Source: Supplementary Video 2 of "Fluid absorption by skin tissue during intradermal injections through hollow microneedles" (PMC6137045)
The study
The authors inject water through a single hollow metal microneedle (700 µm high, 100 µm lumen) into excised, radially stretched pig abdominal skin, and image the tissue with optical coherence tomography (OCT) while controlling fluid pressure and needle position.

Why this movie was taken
It is the higher-frame-rate recording of an injection. The needle has been impacted into the skin, the input pressure is 100 kPa, and the needle is retracted by 0.3 mm; the time of retraction is not printed. Single panel: one vertical cross-section near the needle's mid-section, needle entering from the top, imaged from below through a transparent PDMS backing. Grey level is light backscattered by tissue; there is no stain. Water is transparent and appears dark; signal also weakens with distance from the bottom, so the upper skin is dim and noisy. Consecutive images were averaged to reduce speckle. Acquired at 73.9 frames/s (about 13.5 ms apart); no clock. The file may repeat each image. Scale bar 0.5 mm.

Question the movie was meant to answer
Does the skin tissue around the needle move or change during the injection, and if so where, when and how fast?

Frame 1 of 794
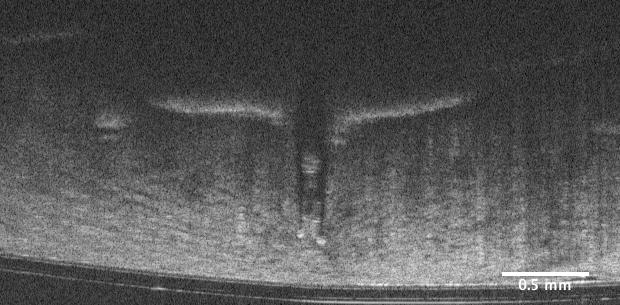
The system is a slab of excised pig skin: a thin epidermis with its barrier layer, the stratum corneum, over a dermis of interwoven collagen and elastic fibres in a hydrated proteoglycan gel. No blood or lymph flow remains, so injected water can only seep between fibres, push them apart or leak back along the needle. In other soft tissues, compressing the matrix narrows its pores and raises flow resistance, while tension and fluid pressure can open it. The experiment asks whether retraction lets water at 100 kPa enter and deform the dermis.

Here the skin appears loaded and sealed around the needle. Its surface, probably pressed against the needle base, gives the strong interface on either side and dips toward the shaft. The shaft spans about 0.75 mm to two bright spots, probably the tip rim, leaving roughly 0.25 mm of dermis above the PDMS, likely squeezed by the tip. Backscattering material between and just above the spots may be tissue plugging the lumen; the echo higher up could be a reflection or a fluid interface.

The dark column is needle and lumen, not a water pocket. The dermis beneath and beside the tip remains continuous, with no visible water-filled cavity, so I read this as before retraction.

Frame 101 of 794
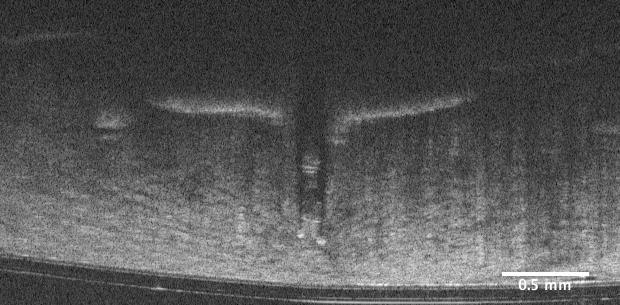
The dermis is holding still: over about 1.4 s, the skin neither swells nor opens measurably. The tip keeps its distance from the PDMS, the surface keeps its dip around the shaft, and the fibre texture beside and below the tip stays in register, so retraction has not begun.

With the needle still pressed in, the collagen network probably carries a nearly steady load. Any viscoelastic relaxation or squeezing-out of interstitial water is either mostly finished or too slow to resolve here. If the 100 kPa is already applied, it is not visibly separating the fibres, which fits a compressed, poorly permeable matrix or a plugged lumen. Slow seepage through existing pores could still go unseen, because it need not move the tissue.

The echo inside the lumen changes slightly in texture but stays at the same depth, so it gives no clear sign of flow. This quiet interval is the baseline for judging later movement.

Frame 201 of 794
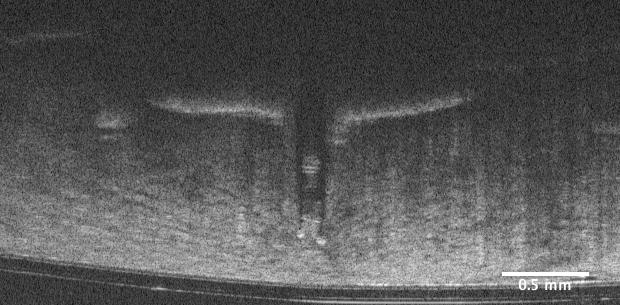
The dermis is still at mechanical rest under the needle. Over another 1.4 s, the tip rim, the dip of the skin surface around the shaft and the fibre texture beside and below the tip all keep their positions, so retraction has still not begun and no water pocket has opened.

This extends the quiet baseline to about 2.7 s. Steady creep of the collagen network, or swelling from water collecting near the tip, should have added up over that time, so any such movement is below what this section resolves. If pressure is already on, the compressed matrix beneath the tip probably still resists inflow, although slow seepage that leaves the fibres in place remains possible.

The backscattering material in the lumen mouth flickers between images but neither advances nor clears, and its average brightness is unchanged. That is compatible with a stationary tissue plug but does not prove one.

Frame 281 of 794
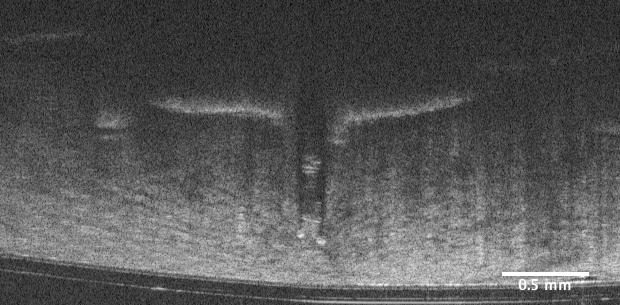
The dermis remains at mechanical rest for about another 1.1 s. The tip rim keeps its height above the PDMS, the surface keeps its dip around the shaft, and the collagen texture beside and beneath the tip stays in register. Retraction has therefore not begun, and the quiet baseline now spans 3.8 s.

The contrast within the lumen flickers from image to image while the tissue around it stays fixed. Averaged over many images, however, the echo partway up the shaft keeps its depth and the material at the mouth keeps its brightness, so there is no trend to suggest that a plug is clearing or that water is entering the skin. Speckle, or very small movements of fluid or trapped debris, could cause the flicker. If the pressure is on, any inflow is still too small or too diffuse to separate the fibres visibly.

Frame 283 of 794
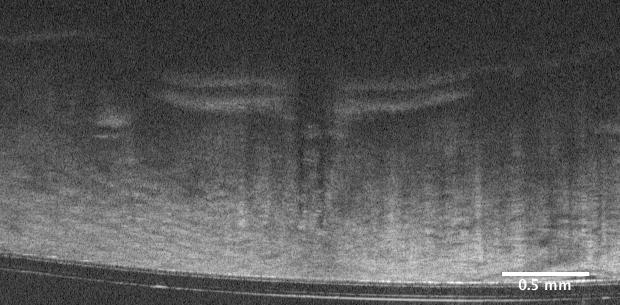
The skin is being unloaded: retraction has begun, and the compressed dermis is starting to spring back. Within 27 ms the tip rim and the echo in the lumen rise away from the PDMS, and the single interface flanking the shaft splits into two bands about 0.1 mm apart. The upper band is probably the needle base lifting off, and the lower one the skin surface it had been pressing, which has itself risen by roughly 0.05 mm. The rim and lumen echo look doubled because averaging blends two positions of one fast upward movement.

The gap beneath the tip widens from about 0.27 mm to roughly 0.3–0.4 mm and remains filled with scattering tissue. The PDMS under the needle also rises by nearly 0.02 mm, as expected if the needle had been pushing skin and backing down together. Elastic recoil of the collagen and elastin network is the likeliest driver, too sudden for seepage. Release should reopen the matrix pores and ease inflow, but no water-filled cavity is visible; the blurred fibre texture reflects motion and does not show swelling.

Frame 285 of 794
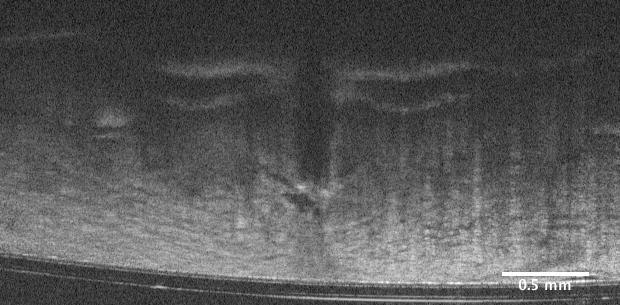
The dermis is torn or prised open at the tip as the needle withdraws. Within another 27 ms the tip rim rises 0.2 mm more, to about 0.55 mm above the PDMS; its total lift of about 0.28 mm is essentially the whole retraction. A sharp-edged dark cleft, roughly 0.2 mm long and under 0.1 mm thick, appears under the tip, and a thinner slanting one runs beside it. Imaging from below rules out needle shadow beneath the tip.

Pressurised water probably fills these clefts, prising collagen bundles apart along weak planes faster than seepage could. Withdrawal may also have torn or sucked them open, with water following. The lumen echo and mouth material have vanished, compatible with a cleared plug, though not proof of flow.

The skin surface recoils unevenly. Beside the shaft it is already about 0.11 mm above its compressed level, but farther out under the needle base it has risen only about 0.03 mm, so the air gap below the base is wider there, near 0.2 mm. The skin nearest the needle was stretched down most and may also have been pulled up by friction with the shaft.

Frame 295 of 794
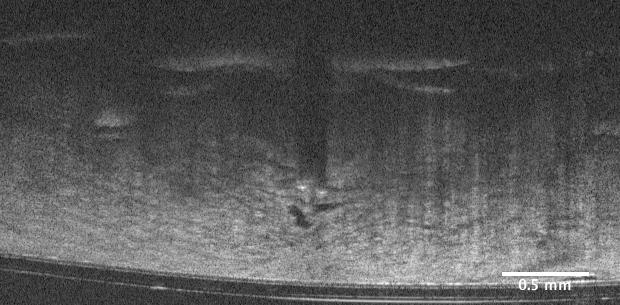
The dermis is springing back around the now stationary needle, and water is probably starting to hold open spaces within it. Over at most 0.14 s the tip rim stays put, so retraction was already complete at the previous note. The skin surface rises fastest beside the shaft, apparently meeting the needle base there, and the gap then narrows outward to leave only its outer parts separate. Elastic recoil is the likely early driver, with swelling from injected water possibly adding to it.

The cleft directly under the tip largely closes within about 27 ms as scattering tissue fills its place. This favours a brief void left by fast withdrawal over the fluid-opened cleft I preferred earlier. A pocket then opens about 0.1 mm deeper, followed by a slanting one on the other side. Because these enlarge after the needle stops, pressure-driven splitting along weak planes between collagen bundles is more likely, though delayed recoil could still reshape them.

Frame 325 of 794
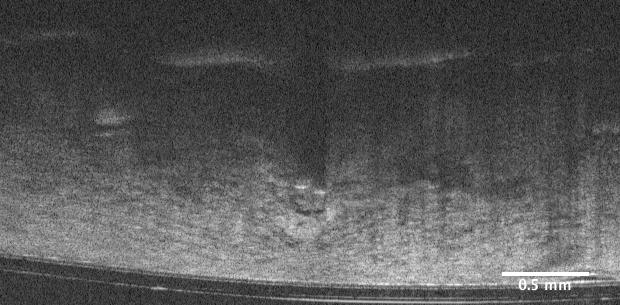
Water is probably now spreading sideways through the dermis along a seam, instead of pooling under the tip. Over 0.41 s the slanting cleft lengthens away from the needle and continues as a fine dark seam. That seam leads to a weakly scattering zone that darkens first 0.5–0.9 mm from the needle and then, within roughly another 0.1 s, out to about 1.2 mm. The cleft itself then thins almost to nothing. Water driven outward between collagen layers would explain this order, though shadowing by altered tissue below could contribute.

The needle tip holds still while the skin surface keeps rising. The outer gap under the base closes on the flank with the weakly scattering zone about halfway through; on the opposite flank the skin echo is still roughly 0.1 mm below the base when it fades. The base echo itself appears to rise by about 0.05 mm, close to what tissue replacing air in the light path would produce, so the base has probably not moved.

The deeper pocket shrinks to a thin, cup-shaped cleft with a brightening rim beneath, perhaps fibres compacted by fluid pressure. These openings look like transient entry paths and not a growing reservoir.

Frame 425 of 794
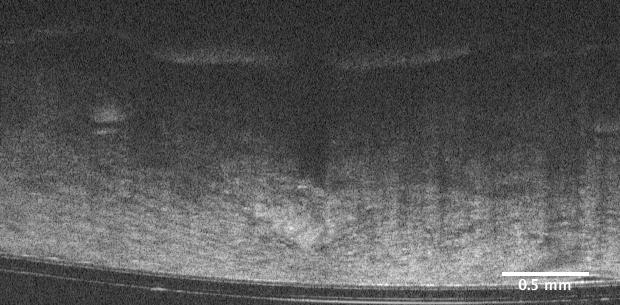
The dermis is now swelling from within along a V-shaped front below the needle, and the last visible pocket closes. Over 1.35 s the needle holds still while tissue under the tip lifts by up to about 0.06 mm. Tissue deeper than about 0.24 mm below the tip stays put or sinks by a few micrometres with the backing. The sharp step between the two slopes up on both sides of the needle, so the matrix is opening along that V, and I infer that water is entering there. The rising tissue is squeezed against the stationary tip, which explains why the cup-shaped cleft fills in and disappears in about the first half. In injected pig subcutaneous tissue, fluid likewise forms no pool and instead forces the matrix to expand (PMC7010616).

The bright patch above the front spreads sideways and deeper into a wedge edged by thin, oblique dark seams. Water between collagen bundles may have raised their refractive-index contrast.

The weakly scattering zone farther out fades as tissue just above it settles by about 0.05 mm, as if a thin fluid layer were draining. Beyond the needle base the skin surface rises on both sides, by 0.03–0.07 mm. Movement is far slower than during recoil but clearly continues.

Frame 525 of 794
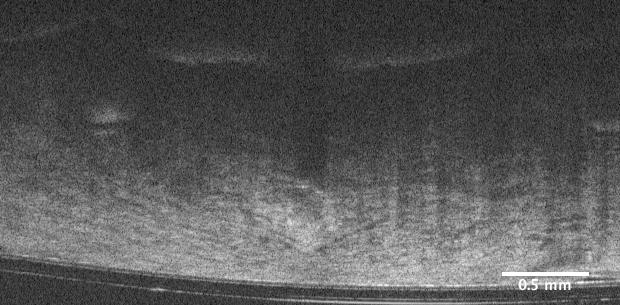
The dermis keeps swelling, more slowly, as the V-shaped front moves outward from the needle. Over 1.35 s tissue above the front rises by nearly 0.03 mm, less than half the earlier amount, while tissue below it stays put. The rising region now reaches about 0.30 mm below the tip, some 0.06 mm deeper than before. The front is probably the edge of the region that water is opening. It travels mainly as a band of deformation, not as a dark, fluid-filled line, so it is easily missed by eye.

The seam rising obliquely from the deep end of the bright wedge becomes clearer along this front and reaches about 0.4 mm sideways. Small slits about 1.4 mm from the needle also stay distinct, perhaps separated fibre layers.

The outer skin surface lifts on both sides beyond the needle base, by about 0.05–0.08 mm on one flank and 0.04 mm on the other, while tissue pinned under the base cannot rise. Swelling from injected water is the likeliest cause; delayed elastic recovery could contribute.

The wedge keeps its brightness and no pocket reopens, so inflow is now dispersed through the fibre network.

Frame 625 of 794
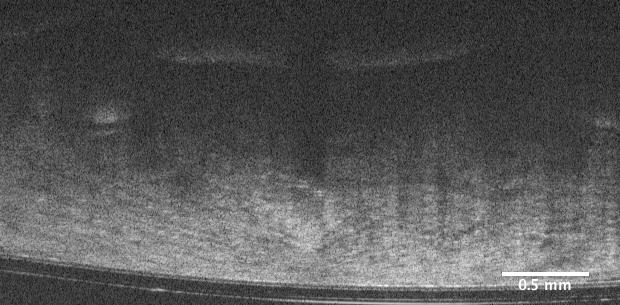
The dermis is still swelling, and the front keeps moving outward at a falling rate. Over 1.35 s tissue under the tip rises by about 0.014 mm, half the previous amount, and the rising region extends to about 0.34 mm below the tip. The slowing fits water spreading into a growing volume of matrix, with a shrinking pressure gradient at its edge, though late viscoelastic recovery could contribute.

The outer skin surface lifts by roughly another 0.04 mm on both sides and becomes fainter on one. On the flank that earlier held the weakly scattering zone, a scattering structure about 1.7 mm from the needle starts to climb, by 0.02 mm, after hardly moving before; its counterpart on the opposite flank stays level. Swelling therefore seems to be reaching farther out, unevenly.

The bright wedge holds its overall brightness, while the oblique seam and the slits about 1.4 mm from the needle lose some contrast. Water may be evening out refractive-index differences, or fibres may have shifted out of this section. No pocket appears, so the expansion is diffuse; the inflow rate cannot be read here.

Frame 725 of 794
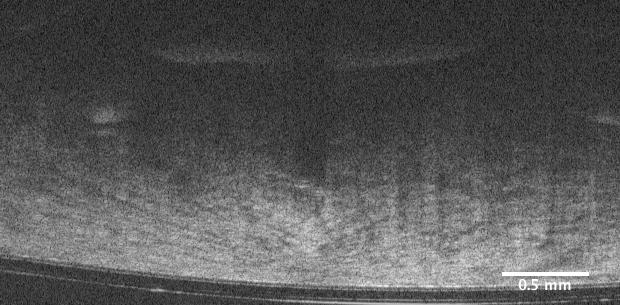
The dermis has not settled: it is still swelling slowly, most visibly away from the needle. Over 1.35 s tissue under the tip rises by only about 0.01 mm, and the rising region reaches about 0.38 mm below the tip. Beyond the needle base, however, the skin surface goes on lifting, by about 0.03 mm on one flank and 0.03–0.06 mm on the other. A scattering structure about 1.7 mm from the needle climbs by another 0.02 mm, as fast as before, while its counterpart on the opposite flank stays level.

Viscoelastic recovery should fade with time everywhere, but here movement fades near the tip while the outer skin keeps its pace. That favours water moving outward through the collagen network and swelling tissue it had not yet reached. Whether this is newly injected water or water already in the tissue redistributing cannot be told apart.

The skin–PDMS interface sinks by about a micrometre, the tip echo stays put, and no pocket opens. The wedge keeps its brightness, so the refractive-index contrast within it has not visibly evened out.

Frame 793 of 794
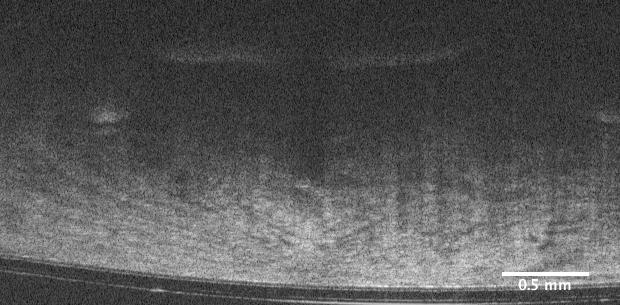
The dermis is still swelling slowly when the recording ends, about 6.9 s after retraction. Over the last 0.92 s tissue under the tip creeps up by only 0.004–0.007 mm. The outer skin surface, now very faint, continues to lift by about 0.015–0.03 mm on both flanks, and the scattering structure about 1.7 mm from the needle keeps climbing at roughly its earlier rate. The tip echo stays where it was.

Small local changes remain. The oblique seam and the slits about 1.4 mm from the needle regain some contrast, so their earlier fading was not a steady closure; water, slight fibre movement or speckle could do this. No pocket opens.

Overall, the tissue responded in two phases: sudden unloading with recoil and brief clefts over a few tenths of a second, then slower swelling in which a V-shaped front moved outward under the tip and the surface domed beyond the needle base. This pattern fits absorption into a distributed fibre network better than filling of one reservoir, and the unfinished rise suggests water is still spreading, although flow itself cannot be seen.

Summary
Excised dermis is a network of collagen and elastic fibres in a hydrated gel. A pressed-in needle squeezes it, and compression lowers the permeability of collagen gels (PMC12350599). For the first 3.8 s the dermis held still with about 0.25 mm of tissue under the tip. Retraction then lifted the tip about 0.28 mm within roughly 50 ms. The skin recoiled, its surface meeting the needle base beside the shaft within 0.14 s and farther out soon after. Sharp clefts opened near the tip. The first closed within about 27 ms, probably a withdrawal void; deeper ones enlarged after the needle stopped, so pressurised water probably split fibre planes. One ran sideways as a seam towards a weakly scattering zone about 1 mm away. As the clefts closed over about 1 s, tissue under the tip began lifting above a V-shaped front that moved outward and slowed. The surface beyond the base domed upward on both sides until the recording ended. Absorption into an expanding fibre network is the likeliest reading, though flow itself was never visible.

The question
The movie answers where, when and how fast clearly; it answers why only partly. The skin does move. Nothing measurable happens through frame 281. Retraction begins by frame 283 and is complete by frame 285. Frames 285–295 show the fastest change: surface recoil of up to about 0.3 mm beside the shaft and clefts within a few tenths of a millimetre of the tip. By frame 325 the clefts have thinned and the outer gap on one flank has closed; by frame 425 the last pocket is gone. Slow swelling then dominates. Tissue under the tip rises by about 0.06, 0.03, 0.014 and 0.011 mm in successive 1.35 s intervals from frame 325 to 725. The lower edge of the rising region moves from about 0.24 to 0.38 mm below the tip. The outer surface lifts about 0.03–0.08 mm per 1.35 s in most places, and has not stopped at frame 793. Elastic recoil probably dominates the first tenths of a second and water-driven swelling the later seconds, but they cannot be fully separated without flow data or a zero-pressure control.

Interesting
1. Clefts opened off the needle axis, at changing places, then vanished within about 1 s. The dermis may split along pre-existing weak planes, then absorb the water into surrounding matrix. Moderately sure of the splitting; less of absorption, since fluid could leave the section. Test with volumetric OCT and zero-pressure retraction, then collagen imaging at the same site.

2. A thin V-shaped band separated rising tissue from still tissue and crept outward, slowing near the tip while the far surface kept rising. It may mark the edge of the region water is opening, shaped by the fixed backing below and the needle above. In pig subcutaneous tissue injected saline expands the matrix without pooling (PMC7010616). Moderate confidence; the band could be a strain front running ahead of the water. Track a fluorescent tracer alongside, and stop the pressure midway to see whether the front halts.

3. A weakly scattering zone darkened outward, 0.5–0.9 mm and then to 1.2 mm from the needle, at the end of a fine seam leading from a cleft; tissue above it later settled. Water may travel sideways between collagen layers, perhaps guided by the radial stretch, and then drain. Shadowing could mimic part of this. Moderate confidence. Test with dyed water and rapid freezing, under different stretch directions, imaging from two angles.

